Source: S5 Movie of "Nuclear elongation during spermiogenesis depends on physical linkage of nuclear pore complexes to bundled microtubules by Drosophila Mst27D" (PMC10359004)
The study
The authors examine how the round nucleus of the early Drosophila melanogaster spermatid is reshaped into the needle-shaped nucleus of sperm. They test the role of Mst27D, a testis protein related to the microtubule-binding protein EB1, using tagged proteins, mutants and live imaging.

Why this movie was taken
It is part of the description of microtubules near the nucleus in control spermatids (with Mst27D function), during the stage of nuclear elongation. Earlier electron microscopy of fixed testes had described microtubules in the "dense complex", a cytoplasmic structure next to the nucleus. Cysts of spermatids were released from dissected testes and filmed live on a spinning disc confocal microscope at 25°C. EGFP-β-tubulin (green) marks microtubules; histone His2Av-mRFP (magenta) marks chromatin in the nuclei. Single panel showing some of the clustered nuclei of a cyst; maximum intensity projections. The printed clock (h:min:s) runs from 0:00:00 to 4:06:02, about 1 min per frame (the methods give 90 s for the related figure panels). Zero is the start of the clip. Scale bar 2 µm.

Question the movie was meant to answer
How are microtubules arranged around spermatid nuclei, and how do their arrangement and the shape of the nuclei change, if at all, over this period?

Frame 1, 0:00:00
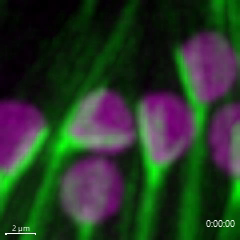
These are sister spermatids, which develop together in a cyst within shared cytoplasm. Each haploid nucleus is anchored at its caudal pole to a basal body, from which the axoneme grows into the tail. In earlier electron microscopy, microtubules lay in the dense complex along one side of the nucleus. During elongation that side becomes the concave face of a "canoe", before histones give way to protamines and the chromatin compacts into a needle. Mst27D is EB1-related, so it may help couple microtubules to the nuclear envelope; here it is functional, and the movie provides the normal course.

The cells are at the onset of elongation. His2Av still fills nuclei that are about 4 µm across and round to slightly oval, so histone-based chromatin is present and compaction has hardly begun. The nuclei are already polarized: EGFP-β-tubulin is brightest at the caudal pole, probably around the basal body, where it meets the tail bundle. From there microtubule bundles run up one side of the nucleus, and in two central spermatids they diverge as a V over its surface. The nucleus at the left edge is flattened where its bundle lies, suggesting close attachment, though a still frame cannot show whether microtubules cause the flattening. Where tubulin overlies chromatin, the projection cannot separate bundles on the envelope from ones inside the nucleus; the envelope is far more likely.

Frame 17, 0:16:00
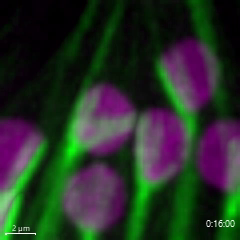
The spermatids keep their perinuclear microtubule scaffold essentially intact for 16 minutes, while the nuclei turn and shift relative to one another. In the left of the two central spermatids, both arms of the V swing the same way by roughly 20°, mostly between 5 and 11 minutes. The arm that ran along the nucleus's lower edge now crosses its face, leaving chromatin exposed beyond it. Nucleus and bundles probably turned largely as a unit, which fits bundles held on the envelope, though sliding over the surface is not excluded.

In the neighbouring central spermatid the side bundle now overlaps the chromatin more, and this nucleus and the uppermost one look slightly narrower. That may be early elongation, but rolling of an already asymmetric nucleus would look the same. The brightest tubulin stays at the caudal pole, and His2Av still fills the nuclei, so chromatin shows no clear compaction. Persistent bundles could still be exchanging tubulin subunits.

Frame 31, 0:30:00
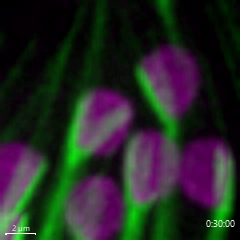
The left central spermatid's V of microtubules is closing slightly, with no net elongation of any nucleus. Its crossing arm swings by about 10° toward the side arm, which barely moves, so the angle between them falls from roughly 52° to 44°. In-plane turning of nucleus and bundles as a unit cannot explain this closing angle, so either the bundles are converging, perhaps by sliding or zippering along the envelope, or the nucleus is rolling and foreshortening the V. In the spermatid below, tubulin that veiled most of the chromatin now leaves one flank clear, with the same two explanations.

The right-hand nucleus has moved further into view and is about 4.5 µm long, with parallel strands confined to one straightened side while its free side stays rounded. This supports one-sided attachment, though not yet causation. The uppermost nucleus stays slightly oval, about 4.6 by 3.5 µm, so it is not elongating over this interval. The central neighbour's apparent broadening is uncertain where another tail overlaps it. His2Av shows no clear compaction.

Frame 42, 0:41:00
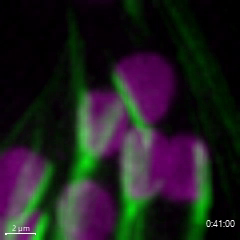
The spermatids still show no elongation, but one microtubule attachment site now comes into clear view. In the uppermost cell, tubulin that veiled almost half the chromatin at 30 minutes withdraws to one edge, mainly between 34 and 39 minutes. It ends as a single bundle along a straight face, opposite a rounded one. The simplest reading is that the nucleus rolled, bringing a microtubule sheet on a flattened side of the envelope into profile; strands gathering sideways into one bundle would look similar. The D-shape shows that flattening and attachment coincide before elongation, as in the right-hand nucleus, but not which causes which.

In the left central spermatid, both arms of the V swing the same way, mostly after 36 minutes, but unequally: the crossing arm by about 17° and the side arm by about 9°. Much of this is probably nucleus and bundles turning together, yet the V also keeps closing, to roughly 37°. The uppermost and right-hand nuclei also shift toward their central neighbours, so overlap now hides some outlines. His2Av still shows no compaction.

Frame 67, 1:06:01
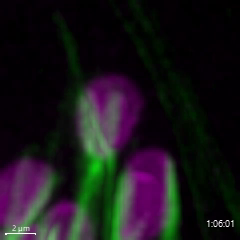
The spermatids still have not measurably elongated; instead, sister nuclei crowd together. The uppermost nucleus slides over the left central one, bringing its bundle across that cell's V by about 54 minutes and nearly onto its side arm by 1:06. The three lines are therefore two cells' scaffolds, not a new array. The right-hand nucleus likewise moves over the central neighbour, so the long body flanked by tubulin on both sides is two nuclei, each keeping its own bundle on its outer side. Its greater length is not elongation.

The left central cell's V goes on closing, because the crossing arm turns by about 15° and the side arm by only about 5°. The angle is now roughly 25°, less than half that at the start. Such steady one-way narrowing fits microtubules gathering into a tighter array, although slow rolling of the nucleus is not excluded. In the central neighbour, tubulin that veiled about half the chromatin narrows to a side band, mostly by 54 minutes, with the same two readings. The attachments survive considerable nuclear movement. A brighter His2Av arc appears where nuclei overlap, probably an overlapping rim rather than compaction.

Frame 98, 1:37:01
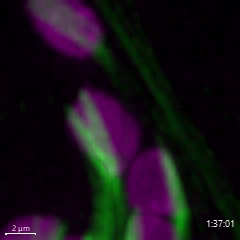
The spermatids spread apart again, and each nucleus takes its own microtubule scaffold with it. The right-hand and central-neighbour nuclei slide from overlap into an end-to-end position after about 1:16. A dark gap now lies between them, and each keeps its bundle on its original side. The brighter His2Av arc disappears as they part, which supports the overlap explanation over compaction. Freed of overlap, the right-hand nucleus measures roughly 4.4 by 3 µm. The same nucleus was about 4.5 µm long at 0:30, so it has not lengthened; its narrower face could come from rolling.

From about 1:20 to 1:36 the uppermost cell's bundle stands apart as a bright line with its own base beside the left central cell's caudal pole, confirming two scaffolds. The left central cell's V now holds at roughly 20–25°. At 1:37 only two closely spaced arms show where three stood a minute earlier, as the overlapping heads shift. So abrupt a change is movement or overlap, not disassembly, and I would not read this composite body's length as elongation. Another nucleus enters with a broad tubulin band over its face, probably a sheet seen face-on, continuous with its tail.

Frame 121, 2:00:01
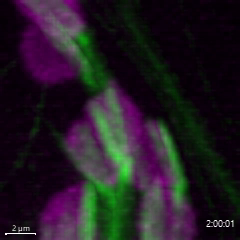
The two overlapping central spermatids separate, and their microtubule scaffolds emerge intact. Three arms are visible again from 1:38, and two distinct bases come to feed a Y-shaped junction of tails. The left nucleus, probably the former uppermost cell, keeps a bundle along its outer edge until about 1:56, but by 2:00 tubulin veils most of its face. This reverses the earlier veil-to-edge changes and fits a curved microtubule sheet rolling from profile to face-on, although strands spreading sideways would look similar. Its neighbour, probably the original left central cell, keeps its V at about 20°, meeting at a bright caudal focus, probably at the basal body.

The left nucleus is now close to 5 µm long, against about 4.1–4.7 µm at the start, but its neighbour covers part of its width, and the right-hand nucleus has not clearly lengthened. Elongation is therefore possible rather than shown. At the upper edge of view, two tail bases now stand side by side behind the entering nuclei, one of them rounded, so two cells lie there. Newly entered nuclei also have bundles on their straighter sides and rounded free sides. His2Av shows no clear compaction.

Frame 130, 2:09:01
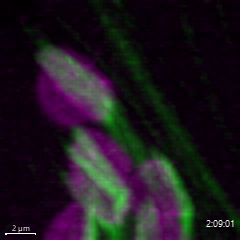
The spermatid heads lurch together toward their tails while their microtubule attachments hold. Little changes until 2:06; then the left central cell's bright caudal focus moves about 3.6 µm tailward by 2:09, and the neighbouring nuclei move with it. That cell's two arms swing the same way by roughly 13–22°, while its tail hardly turns, so tubulin now bends more sharply at the caudal focus, as if the nucleus pivots on its joint with the tail, probably at the basal body. The speed and the shared shift suggest movement of the cyst, perhaps a sudden shortening, rather than remodelling of the scaffold.

The two upper nuclei come fully into view. Their two tail bases stood side by side until 2:07 and almost line up by 2:09. The broad band with fine lengthwise strands, about 1.5 µm wide, is therefore probably two overlapping scaffolds, and its length is no evidence for elongation. A rounded nucleus lies beneath it.

The right-hand cell's bundle now curves around a convex edge, so attachment need not always coincide with a flat face, though the lurch may have bent it. His2Av shows no clear compaction.

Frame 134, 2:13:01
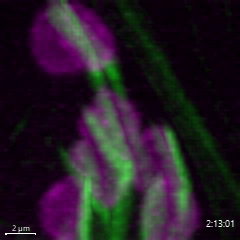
The spermatid heads drift back after the lurch, and two upper sister cells slide out of register, showing that each has its own scaffold. The left central cell's caudal focus returns by about 1.4 µm and both its arms swing back by roughly 15°, partly relieving the bend there. Such quick reversal suggests elastic recoil of the cyst or a compliant head–tail joint, not microtubule regrowth.

From 2:10 the two upper tail bases separate again, and by 2:13 two bright caudal stumps feed separate arrays: a narrow bundle running between the two nuclei and a fainter veil over the chromatin of one of them. One of these nuclei keeps a rounded free side, opposite the bundle. An upper cell's tail now crosses the left central cell's nucleus, so the extra strand there need not be new.

The right-hand cell's curved bundle straightens with chromatin beyond it, probably from rolling and from release of the earlier bend. His2Av shows no clear compaction.

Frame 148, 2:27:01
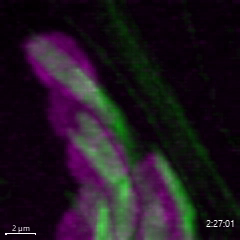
The spermatid heads lurch tailward twice more, and their microtubule scaffolds ride with them. The left central cell's caudal focus moves back to about its starting place by 2:16, then about 2 µm tailward by 2:18, back by 2:21, and about 2.5 µm tailward again between 2:25 and 2:27. Each lurch tips the upper and central heads sideways and each recovery partly rights them. Sudden onset, slower return and similar repeats after 8–9 minutes argue for whole-cyst movement acting on a compliant head–tail joint, not directed microtubule remodelling. What drives it is not visible.

The left central cell's two arms become nearly parallel, with fainter tubulin between them. This looks like a ribbon with dense edges, and a V that does not reopen as the head swings favours real gathering, though rolling or overlap with the upper cell could also close it. The rounded upper nucleus slides tailward, exposing the other's oval outline and a broad band over its face. The two tail bases now line up as one, probably superimposed. The oval nucleus looks elongated, but overlap hides its caudal end.

The right-hand cell's bundle returns to the outer edge, supporting rolling. His2Av shows no clear compaction.

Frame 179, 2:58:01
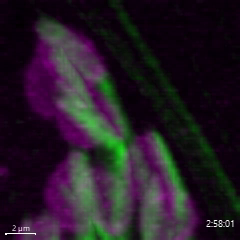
The spermatid heads keep lurching and swinging on their tails, but elongation is becoming more credible. The left central cell's focus moves nearly 3 µm tailward at 2:33–2:35 and lurches again at 2:53–2:54, recovering after each. After 2:39 its head and microtubules also tilt by roughly 20° while the tail holds its direction, so tubulin at the bright caudal focus is bent about 50° off the tail line by 2:58, probably at the basal-body joint. The scaffold now reads as one tapering band with chromatin on both flanks, clearest at 2:34 and 2:53 when the cells part. The two arms of the earlier V have therefore probably become one ribbon, though closely packed bundles would look alike.

In the upper cell, a distinct band broadens after 2:42 into a veil over most of the nucleus. Rolling of a microtubule sheet is likelier than new assembly, but spreading strands are possible. The rounded sister slides out sideways, with a bare free side, then back into overlap.

Around 2:34 and 2:53 the left central nucleus is clear of its neighbours and is about 5 by 3.2 µm, against a nearly round 4.1–4.5 µm at the start. The upper nucleus, with a tapered tip, is nearer 6 µm, but overlap makes it less reliable. His2Av shows no clear compaction, so elongation would be preceding condensation.

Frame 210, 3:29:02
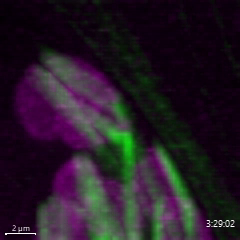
Two more lurches tip the spermatid heads further over while their tails hold direction, and the overlapping scaffolds of three upper cells come apart. The cells move about 3.5 µm tailward by 3:11 and about 2 µm at 3:26. The left central cell's bundle leaves its bright caudal focus bent roughly 50–65° off the tail line, sharpest at 3:26 and still bent at 3:29. In wild-type early canoe spermatids elsewhere the head–tail axis is straight [PMC13104979, preprint], so this bend may be imposed by the cyst's movement.

At 3:03 this cell's band, the rounded sister's band and the upper cell's veil lie side by side. The first two overlap from about 3:09; from 3:19 a slit opens between them, and the lurch at 3:26 parts them clearly. One band joins the focus. The other runs along the straight side of the rounded sister, which has slid out, so the sister does carry microtubules. A single sheet has not split.

At 3:09 a lower nucleus seen almost pole to pole is roughly 5.5–5.8 by 3.3 µm, with tubulin along it, but the nucleus behind the right-hand cell is still under 5 µm, so elongation is uneven. The right-hand nucleus, blunt-ended earlier, now tapers toward its apex beside its straight bundle. His2Av still shows no clear compaction.

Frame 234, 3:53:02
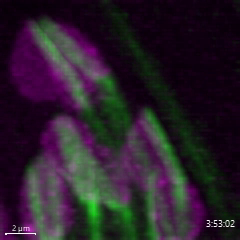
The left central cell's scaffold drops out of view, leaving the rounded sister and the upper cell as the two visible arrays. Its bundle stays bent about 55° off the tail line until 3:37, then bundle and focus fade by 3:39. Both return for about a minute at 3:42, when the cells lurch tailward again, and fade once more as they recoil. Tubulin that reappears so quickly had not disassembled; this cell was probably turned, covered or moved out of the imaged depth. Its bend is not seen to straighten. Chromatin remains between the two visible bands and may be its nucleus.

By 3:53 the rounded sister's band and the upper cell's band, separated by a slit, each continue into their own fainter caudal tubulin, in line with their tails. They are therefore two scaffolds.

Below, caudal poles come into view as the cells shift. A broad band covers one nucleus's face, with chromatin on both flanks, and meets a bright stump. Pole to pole this nucleus is about 6 µm, consistent with continuing elongation, but a second stump beside it reveals an overlapping sister, so the composite's width and greater length are unreliable. The right-hand bundle stays along the outer edge of its tapering nucleus. His2Av still shows no clear compaction.

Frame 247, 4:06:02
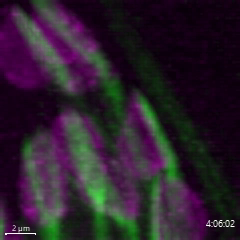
The spermatids end the clip modestly elongated, with microtubules still held along one side of each nucleus. The right-hand nucleus gives the best same-cell comparison: it was rounded and about 4.4–4.5 µm long at 0:30 and 1:37, and now tapers to a point at its apex and is roughly 5.5–6 µm long. Its bundle follows the straight outer edge into its caudal attachment.

In the lower central cell, tubulin veils most of the nucleus until about 3:57, then resolves by 4:06 into a lengthwise band about 1.5 µm wide, with chromatin on both flanks. Rolling and the sister's sideways shift probably explain this better than microtubules gathering so quickly. The band tapers into the bright caudal focus, which now overlies the nuclear end. This body measures up to 6.5 µm, but the sister's overlap makes that an upper limit; its left neighbour is nearer 5–5.5 µm. The nucleus behind the right-hand cell was still about 4.7 µm at 3:58, so cells differ or some are foreshortened. Above, the two bands move further apart and the partly cropped sister keeps its rounded free side.

His2Av shows no clear compaction, so shaping apparently begins before condensation. The persistent attachment fits microtubules guiding or bracing the nucleus, but this control movie cannot show that they drive elongation or that Mst27D is required.

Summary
Sister spermatids in a cyst begin turning round nuclei into elongated, tapering ones, each carrying a one-sided microtubule scaffold rooted at its caudal pole, probably at the basal body. At 0:00 the nuclei are about 4.1–4.7 µm long and already polarized, with EGFP-β-tubulin running from the caudal focus along one side. Over the first hour the clearest scaffold, a V on the left central cell, narrows from 50–60° to about 25°; it holds near 20° until about 2:00 and then reads as one band, consistent with bundles gathering. Between about 0:41 and 2:00 nuclei crowd, overlap and separate, each keeping its scaffold. Edge bundles and broad veils interchange, probably as a curved sheet rolls with its nucleus. From 2:06 the heads lurch tailward together by about 1–4 µm every 8–19 minutes and then recoil, so much apparent rearrangement is movement. Elongation is modest: the right-hand nucleus goes from 4.4–4.5 µm at 0:30–1:37 to roughly 5.5–6 µm and pointed by 4:06. His2Av shows no clear compaction, so shaping apparently precedes condensation.

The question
Partly answered. Microtubules run lengthwise from the caudal focus over one side of each nucleus, as an edge bundle in profile (0:41, uppermost cell; 4:06, right-hand cell) or a V or band face-on (0:00, 2:53), leaving the opposite side bare. This asymmetry persists. In the left central cell, followed with fair confidence through overlap, the V closes to a band and does not reopen, so gathering is likelier than rolling alone, though one projected cell cannot settle it. Nuclei change from round to modestly elongated, unevenly: a lower nucleus reaches 5.5–5.8 µm by 3:09, while another is still about 4.7 µm at 3:58. Causation is not tested here. In the paper's Mst27D mutant movie (S7), tubulin over the nuclei looks like fine streaks without such bright bundles, yet many nuclei still become oval; so bundling may matter more for later shaping than for starting elongation. That is only a tentative visual comparison, with a different tubulin label and scale.

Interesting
1. Lurching cyst: from 2:06 to 3:42 the heads jump tailward within one to three minutes, then drift back, and heads bend up to about 65° off their tails (3:26). I am sure of the movement, unsure of its cause; contraction of the enclosing cyst cells or strain in the released cyst are guesses. Wild-type early canoe spermatids usually hold a straight head–tail axis [PMC13104979, preprint]. Track a basal-body and a cyst-cell marker in 3D, with and without actomyosin inhibition.

2. From V to band: paired arms with fainter tubulin between them (0:00, 2:27) become one band about 1–1.5 µm wide (2:34, 2:53). Moderate confidence. Use 3D imaging or electron tomography to separate gathering from rolling, and photobleach the arms to see whether existing microtubules move together.

3. Flat, then tapered: profile nuclei are D-shaped beside their bundles (0:41), and the right-hand nucleus later narrows to a point at its apex along a straight bundle (3:33–4:06), with no clear concavity. Moderate confidence, from few profiles. Segment envelope-labelled nuclei in 3D, then sever or depolymerize the microtubules and look for rounding.

